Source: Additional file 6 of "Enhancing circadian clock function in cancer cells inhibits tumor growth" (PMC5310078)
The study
The authors study the circadian clock inside mouse B16 melanoma cells and tumors, and how it relates to cell division and tumor growth. They use dexamethasone (DEX), a glucocorticoid receptor agonist commonly used to act on the clocks of cultured cells.

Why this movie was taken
To follow the reporter at the level of single cells in tumor tissue. A 200 µm slice of a B16 lung tumor, formed by cells carrying Bmal1-Luc (luciferase driven by the promoter of the clock gene Bmal1), was kept under a microscope inside an incubator. Grey level is bioluminescence: brighter means more reporter light. Images were taken every 30 min with 29 min exposure, by CCD camera. According to the caption there are 44 h without DEX and 68 h after DEX. The printed clock reads 0 h in the first frame and 68 h in the last, so it probably restarts for the second part; where the change falls is not known from the frames supplied. No scale bar is visible in them.

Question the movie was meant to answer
How does the Bmal1 reporter signal of individual tumor cells behave over time without DEX and after DEX?

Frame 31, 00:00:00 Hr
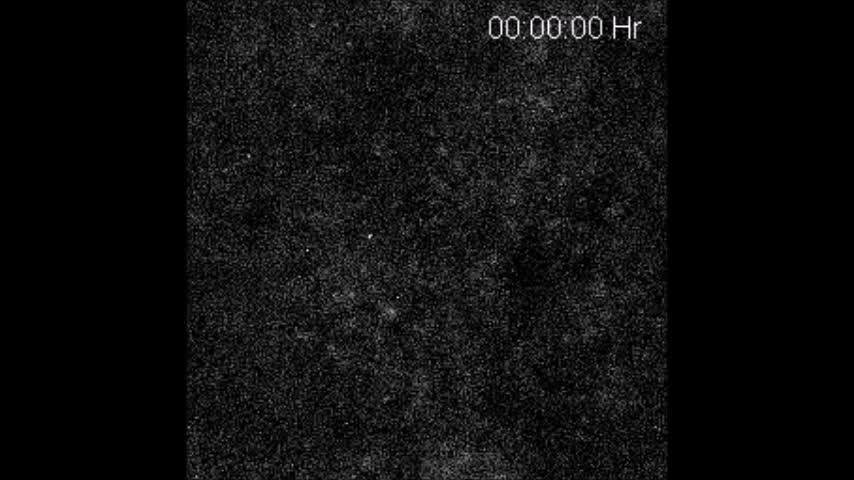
The system is a living slice of B16 melanoma grown in the lung, in which tumor cells carry luciferase under the Bmal1 promoter. In the clock known from other mammalian cells, BMAL1 and CLOCK switch on Per and Cry, whose proteins feed back to inhibit them. They also drive Rev-erb, whose product represses Bmal1 while ROR proteins activate it (PMC2265523), so Bmal1 transcription rises and falls about once a day. Luciferase activity in cells can last from about 2 h to 2 days, depending on luciferin dose (PMC5117186), so light can follow that rhythm with some lag and smoothing, although it also depends on luciferin, oxygen, ATP and the number of living cells. DEX activates the glucocorticoid receptor, which in many cells induces Per1 and resets the clock. The experiment asks whether individual tumor cells cycle unaided, and whether DEX starts, strengthens or aligns their rhythms.

At 0 h, in the part titled -DEX, the tumor cells emit very little reporter light. Only faint, cell-sized or broader patches rise above camera noise, with dimmer areas between them, so output is low and uneven; the sharpest specks are probably detector events rather than cells. One frame cannot separate a weak or suppressed clock from cells at their trough, cells out of phase with one another, or regions with few live, reporter-bearing cells.

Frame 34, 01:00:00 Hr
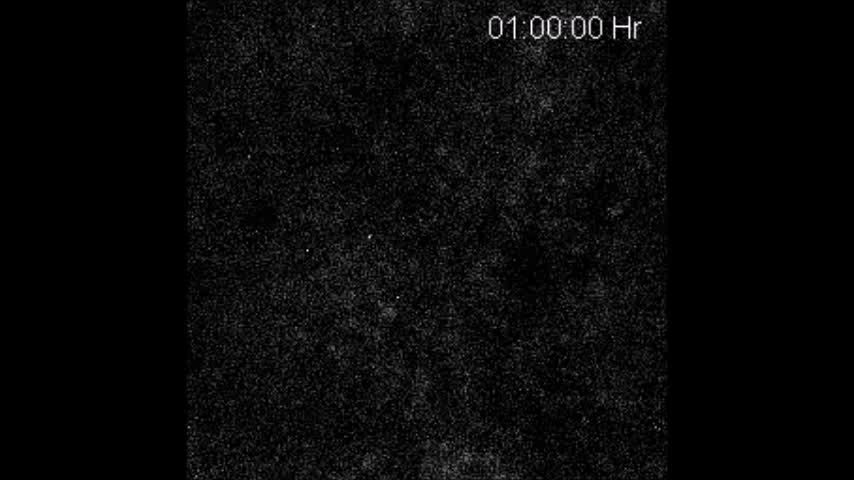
The tumor slice loses about 40% of its displayed light in this first hour, yet the pattern of emitting cells stays the same. The same faint patches persist in the same places, including the broad one at the lower edge of the field, and the same dim areas lie between them. This makes the patches more likely to be real groups of reporter-bearing cells than camera noise, and the cells show no obvious displacement.

The whole slice dims, dark areas included, and the differences between patches and gaps shrink by roughly a quarter, so the loss is not only a falling camera background. An hour is a small part of a daily cycle, so a coordinated fall in Bmal1 transcription is an unlikely main cause; luciferase already made would have to be lost very fast. Settling of luciferin, oxygen or temperature after mounting, or fading light-induced afterglow, would fit better, but two time points cannot decide.

Several of the sharpest specks also stay put, so most are probably fixed hot pixels rather than one-off detector events. Whether individual cells cycle remains open.

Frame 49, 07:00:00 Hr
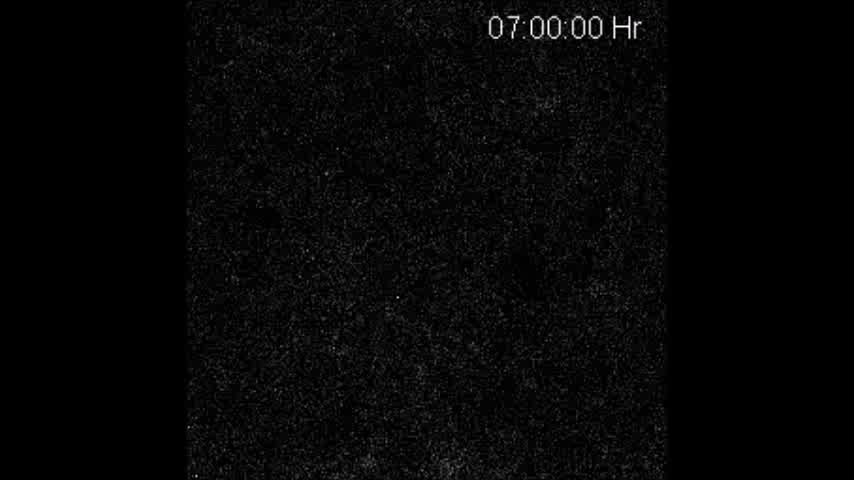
The slice goes on dimming until about 3 h, then holds roughly level to 7 h, while individual groups of tumor cells go separate ways. The cell-sized patch near the center of the slice is brightest relative to its surroundings at about 3 h and then weakens until it barely clears noise by 7 h; a smaller source toward one side is largely lost sooner. The small group in the upper tissue and the one beside the dark gap instead hold or gain against their surroundings, and the groups at the lower edge remain detectable.

Differing behavior of neighbors argues against one clock phase falling through the whole slice. Cells at the center may have lowered Bmal1 promoter activity while existing luciferase decayed; movement out of focus or local loss of health would look similar, and a later rise in the same place would argue against death. The early slice-wide loss fits luciferin, oxygen or temperature settling after mounting at least as well as a clock.

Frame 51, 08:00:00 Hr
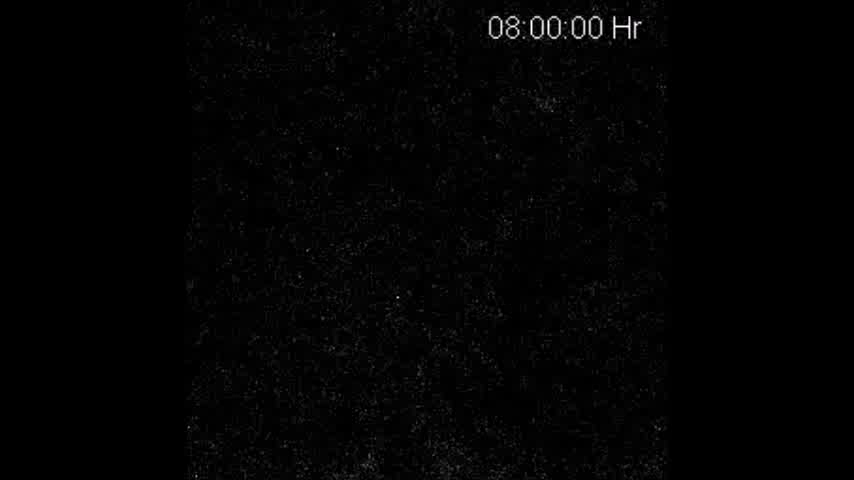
The tumor cells show no definite new change in reporter output over this hour. The groups at the lower edge, the small one in the upper part of the slice and a fainter one toward the side all still emit from the same places, and the source near the center remains at the limit of detection. Bmal1-Luc cells are therefore still making light, so they keep some luciferase, ATP, oxygen and luciferin.

The tissue between these groups looks abruptly darker and blocky, but video compression discards faint grain this way, so the drop cannot be read as cells shutting off their Bmal1 promoter. A real decline continuing from the earlier hours may lie beneath it, since luciferase would fade gradually as synthesis falls, but this step cannot measure it.

Survival of the brighter groups argues against wholesale death of the slice. It does not separate a approaching clock trough from slow loss of substrate or health; only a later rise in the same cells would do that.

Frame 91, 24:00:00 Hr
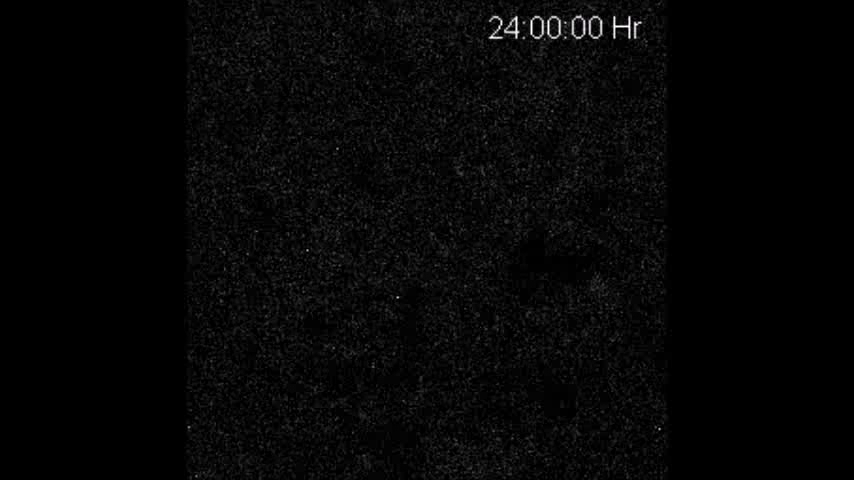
Individual groups of tumor cells now change in different directions, which argues against one clock phase shared across the slice. The group in the upper part stays lit to about 13-14 h, then fades and no longer stands out by 18-24 h. The larger lower-edge group emits throughout; its smaller neighbor dims to about 15 h but stands out again at 18-24 h. Beside the dark gap, the source that was lit in the first hours cannot be detected at about 11-14 h, returns by 17-18 h and is a compact, cell-sized source by 24 h. The central source, at noise from about 9 to 17 h, begins to reappear weakly after that. One or a few cells in these places have probably lowered and then raised Bmal1 promoter activity, although movement into focus or altered luciferin supply remains possible.

Diffuse signal across the slice rises by 12-13 h, drops by 16-18 h and returns by 21-24 h. That is too fast for a daily cycle and is partly compression and background, so I would not call it synchronized Bmal1 transcription. Return of emission in the same places weakens the idea of general death or substrate exhaustion, but no cell has yet shown a complete, repeated cycle.

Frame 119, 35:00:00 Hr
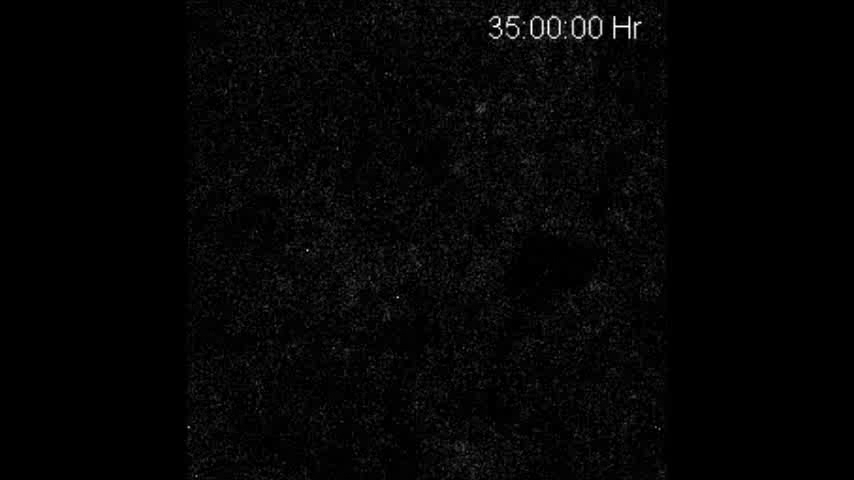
Tumor cells in different parts of the slice keep raising and lowering reporter output at different times, which strengthens the case against one shared phase. The compact source beside the dark gap is brightest against its surroundings at about 28-29 h, more than three times their level, and then declines slowly, still clearly visible at 35 h. Having been lit in the first hours and lost at 11-14 h, this place has now gone through one dim phase and one bright phase about a day after the first. The central source likewise stays weakly lit from about 25 h to 35 h. Both fit a roughly daily return of Bmal1 transcription in living cells, though loss and recovery of focus or local supply could mimic it, and neither has repeated.

A small source in the upper part emerges around 30-31 h and is strongest at about 33 h. It lies about an eighth of the field width from the group that faded there after 14 h, so it is a different cell or cells rather than a recovery of that group. The lower-edge group emits throughout; cells out of phase within it could mask individual rhythms. Diffuse light falls after 24 h, partly through compression. This is still the -DEX part, so these changes arise without DEX.

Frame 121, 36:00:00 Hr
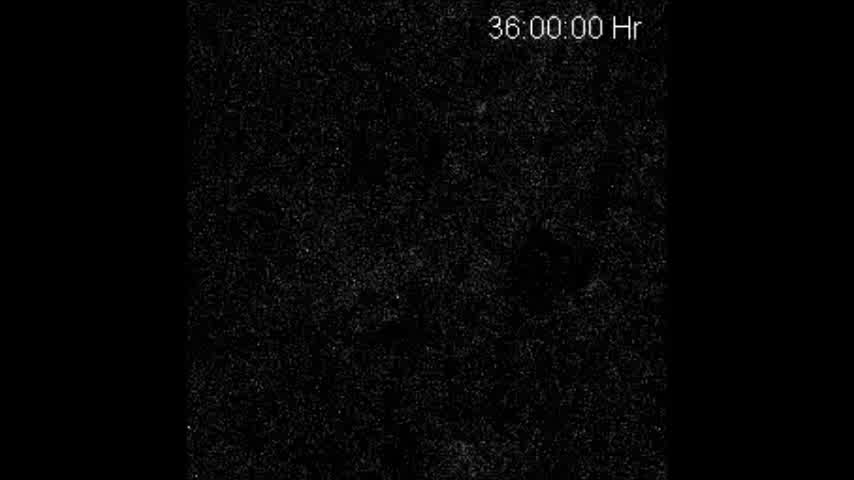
The tumor cells show no definite change in reporter output over this hour. The small source in the upper part of the slice still emits, perhaps slightly less sharply, and the lower-edge group remains lit. Weak emission also persists beside the dark gap and across the central tissue. The upper source has now lasted from about 31 to 36 h in one place, so it is probably one or a few cells with sustained Bmal1 promoter activity rather than a detector event. Luciferase lasting hours would smooth its light from one exposure to the next, so a flat hour is compatible with a slow daily rhythm but does not show one.

The gap stays dark while its neighbors emit, so it probably lacks live reporter cells, as a vessel, necrotic pocket or non-tumor tissue would; its altered outline is compression, not cells moving in. Nothing here suggests a shared response such as DEX might cause.

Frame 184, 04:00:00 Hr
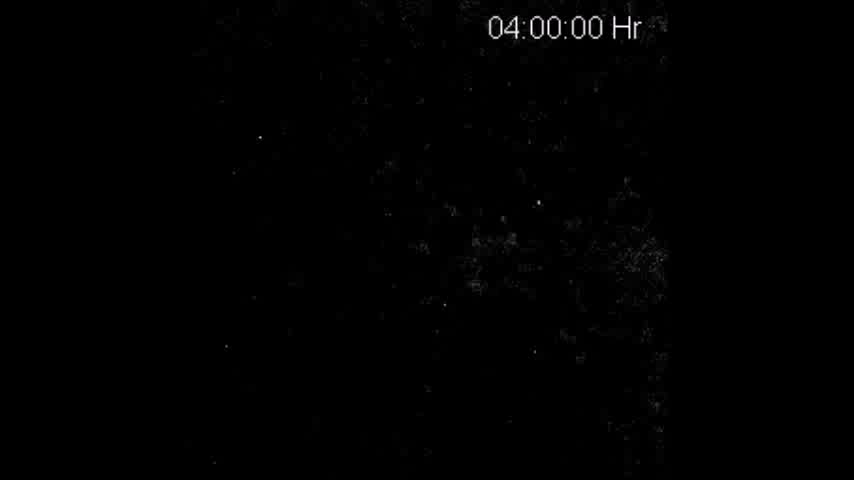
Between 36 and 44 h the slice brightens almost everywhere without DEX, while single sources still change out of step. Displayed light nearly doubles, most in a band of central tissue. The dark gap gains more than half as much, so a large part is added background or scattered light, but the contrast between cells and gaps also grows by about a third, so a broad rise in Bmal1 promoter activity may contribute. The small upper source remains to about 40 h and no longer stands out at 44 h, and the smaller lower-edge source fades by 40-42 h, while a compact source strengthens above the dark gap and the larger lower-edge group still emits.

A +DEX title follows and the clock restarts, now reading 4 h. Nearly the whole field is at display black from 0 to 2 h, except for specks and one elongated, cell-sized source in the upper tissue that fades by 2 h. By 4 h reporter-bearing cells emit from a central cluster and a broader group toward one side. DEX probably binds the glucocorticoid receptor and induces Per1, resetting clocks, but the darkness is no proof of Bmal1 shutdown: the image has been cropped or positioned differently, since fixed camera specks reappear displaced by one constant offset, the tissue pattern no longer clearly matches, and black may be set at another level. Earlier cells therefore cannot be followed into this part.

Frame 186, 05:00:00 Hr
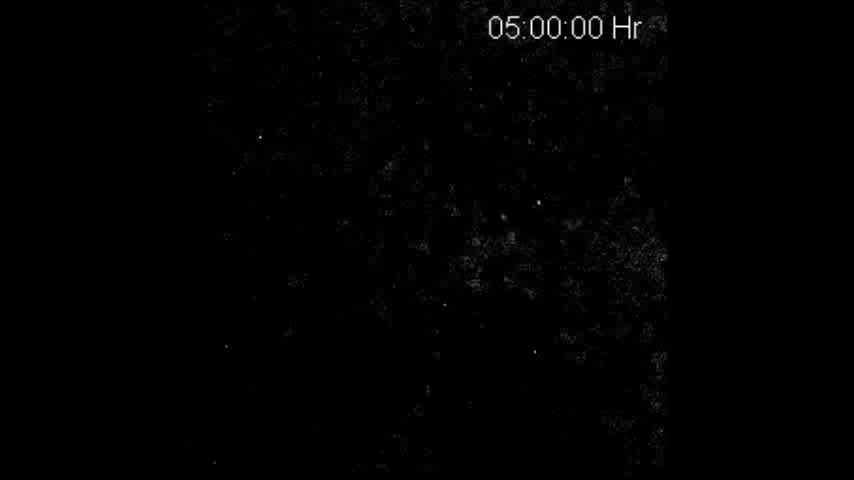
Reporter-bearing tumor cells in several parts of the slice now emit more light together. The central cluster fills in and gains cell-sized sources along its edges, the broad group at the side strengthens and extends, and weak emission appears across the upper tissue, all without obvious movement. The share of the field above display black doubles in this hour, from about a tenth to a fifth. The fixed detector specks do not brighten comparably, so a simple gain change is unlikely, although the black level and compression exaggerate how abruptly faint cells appear.

DEX-bound glucocorticoid receptor may be bringing the cells' clocks into a common phase in which Bmal1 transcription climbs and new luciferase accumulates. One hour cannot establish that: fresh luciferin, recovering oxygen or temperature after handling, or a rising background would also lift many cells at once. The large area below the central cluster stays mostly at display black, so its cells are either few or too dim to register. A later fall and second rise in the same cells would favor the clock.

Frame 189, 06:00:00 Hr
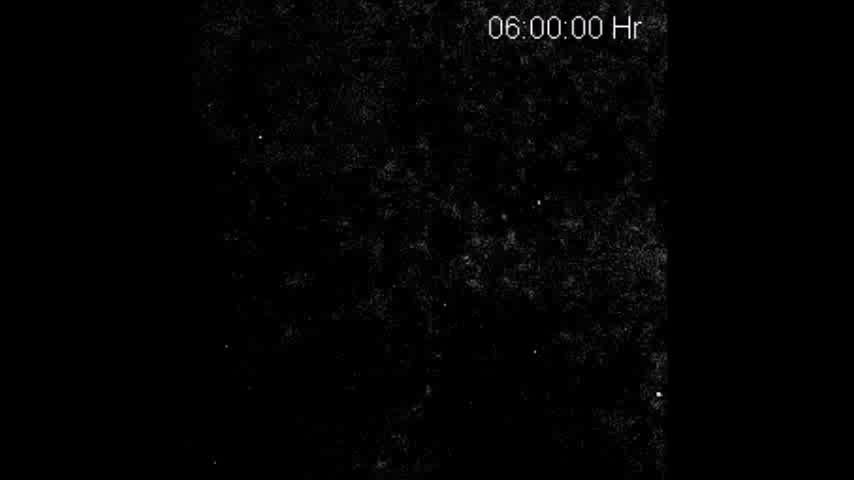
More reporter-bearing tumor cells reach detectable output in this hour, so the shared rise noted at 5 h continues, mainly by recruiting faint tissue: the share of the field above display black doubles again, to a little under half. Weak emission now fills much of the space between the central cluster and the broad side group, and spreads in the upper and middle tissue. Cell-sized sources in the central cluster keep their places without clearly brightening, so cells are not migrating in.

Rising Bmal1 transcription after a DEX-driven reset could add luciferase gradually across many cells, lifting dim ones past threshold. The broad, low-contrast gain fits recovering luciferin, oxygen or temperature, or a rising background, at least as well, and compression exaggerates it. The large area below the central cluster remains dark, but because it lies at display black this cannot exclude an even rise in background.

The intense new spot near the side edge is probably a detector event: luciferase could hardly accumulate that much in one cell within an hour. Synchrony is still unproven without a later fall and second rise.

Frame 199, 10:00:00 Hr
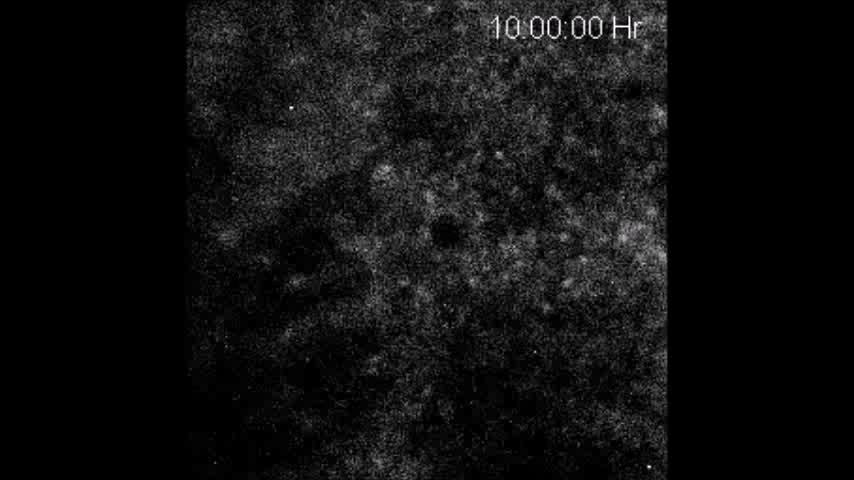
Reporter-bearing tumor cells across most of the slice raise their output steadily from 6 to 10 h, about sevenfold in displayed light, which fits many cells increasing Bmal1 promoter activity together. Each hour adds light, as expected if luciferase synthesis outpaces its turnover. The broad side group brightens and resolves into cell-sized sources, a compact cluster in the upper-middle tissue strengthens in place, and the upper tissue fills in. Before DEX, distinct groups rose and fell out of step, so a shared phase set through the glucocorticoid receptor is now more plausible. Recovering luciferin or oxygen could still contribute, and fluctuating background adds to the haze.

A small round area in the center stays dark while its neighbors brighten, so it is probably a vessel lumen, necrotic pocket or non-tumor tissue. Much of the area below the central cluster now emits weakly, so it holds reporter-bearing cells that had been below detection.

The response is uneven: a small source above the central cluster is lost into its surroundings by 8-9 h. No fall or second cycle has followed yet.

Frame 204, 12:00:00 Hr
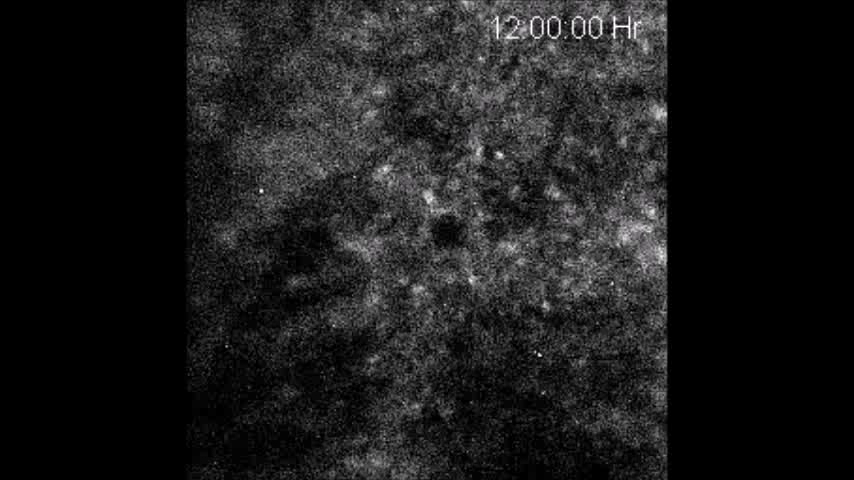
Reporter-bearing tumor cells go on raising their output together, so the shared rise has now lasted about eight hours, from 4 to 12 h, and is at its steepest near 11-12 h. It fits a slow climb in Bmal1 transcription across cells brought into similar phase, with luciferase accumulating faster than it is lost. Duration alone does not prove that: in other luciferase recordings the first cycle after a medium change is usually set aside because light changes transiently (PMC2265523), and improving luciferin supply could do the same here.

Individual cells strengthen in place: the source just above the round dark area and the compact one in the upper-middle tissue both brighten, a neighbor of the latter emerges by 11 h, and the side group intensifies. The round area stays dark against brighter surroundings, so rising background cannot explain everything, though it probably adds to the broad haze at 12 h.

The cells are not uniform: a source above and to one side of the round area stops gaining on its surroundings at about 11 h while its neighbors continue to climb. Some cells may therefore differ in phase or response. No collective peak is visible yet.

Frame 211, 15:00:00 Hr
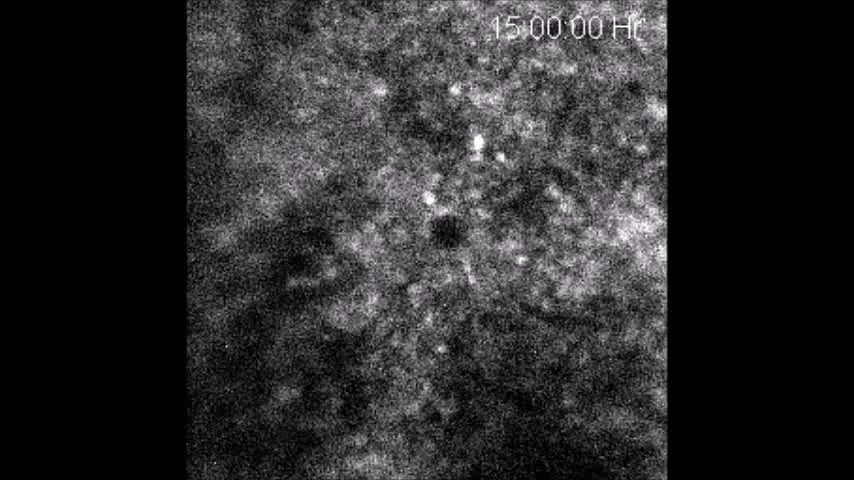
Reporter-bearing tumor cells still raise their output together: light climbs each hour across most of the slice, so the shared rise now spans about 11 h after it first became visible. This slow, sustained gain continues to fit Bmal1 promoter activity rising in cells brought to similar phase, presumably by DEX. The round area stays dark against brighter surroundings, so much of the gain comes from tissue rather than background.

Single cells climb at different rates. The neighbor of the compact upper-middle source gains light every hour from 11 to 14 h, becomes the strongest emitter and levels off at 15 h, while the compact source changes much less. A continuous climb over several hours fits accumulating luciferase better than a cell suddenly rounding up or moving into focus, though these could add to it. Another source emerges above them by 12-13 h and keeps strengthening, and the cell beside the round area is close to its maximum.

A source above and to one side of the round area instead fades into its surroundings by 15 h, so alignment is incomplete. The population has not yet visibly peaked.

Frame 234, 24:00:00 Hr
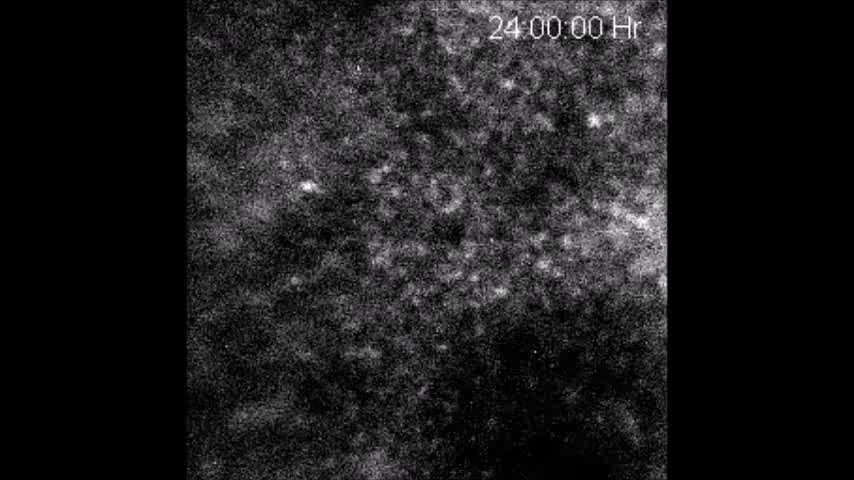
The tumor cells pass their shared peak and lose reporter light together, the first collective fall since the clock restarted. Output is highest at about 17-18 h in nearly every part of the field, then declines hour by hour, and by 24 h it is down by about 40%. This fits Bmal1 transcription entering its falling phase, probably as REV-ERB repression outweighs ROR activation, while existing luciferase decays. The slow rise and fall favor a DEX-aligned clock over handling recovery, but luciferin depletion or failing health could also dim the slice; a second rise would be the test.

Individual cells differ. The strongest upper-middle emitter weakens from 17 h and is lost into its surroundings by 24 h, and its compact neighbor is lost by 19 h. Cells in a ring just above the round dark area become distinct at about 17-18 h and remain so to 24 h, dimming only with the slice. Two other sources brighten against the trend: one toward the side group gains from 17-18 h and is strong by 21-23 h, another on the opposite side appears at 21 h and is strong by 23-24 h. These late cells argue against uniform substrate loss and suggest that alignment is partial, although movement into focus could contribute.

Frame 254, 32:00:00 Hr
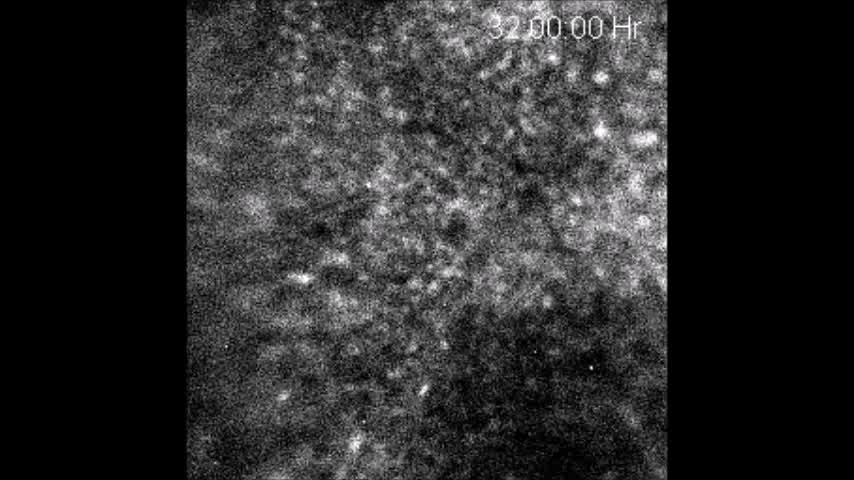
The tumor cells begin a second collective rise in reporter output, the test the earlier notes were waiting for. Light across most of the slice is lowest at about 25-26 h, then climbs each hour from 28 to 32 h. Both upswings are steepest about 20 h apart, near 11 h and 31 h, somewhat short of a day. This fits REV-ERB repression easing and Bmal1 transcription resuming in cells that DEX has probably aligned, and it weakens luciferin depletion or death as the cause of the fall. The round dark area brightens too, so scattered light or background supplies part of the gain, but cells also stand out more strongly from their surroundings.

Different cells now stand out. A strong source appears in the side group by 28 h, another above it by 31 h, and several in the lower tissue between 28 and 31 h. The late source on the opposite side stays lit through the trough, is brightest at about 25-26 h and fades by 31 h as the population rises, as an out-of-phase cell would. The source toward the side group weakens by 27 h, and one re-emerges slightly displaced at 28 h; whether it is the same cell is uncertain.

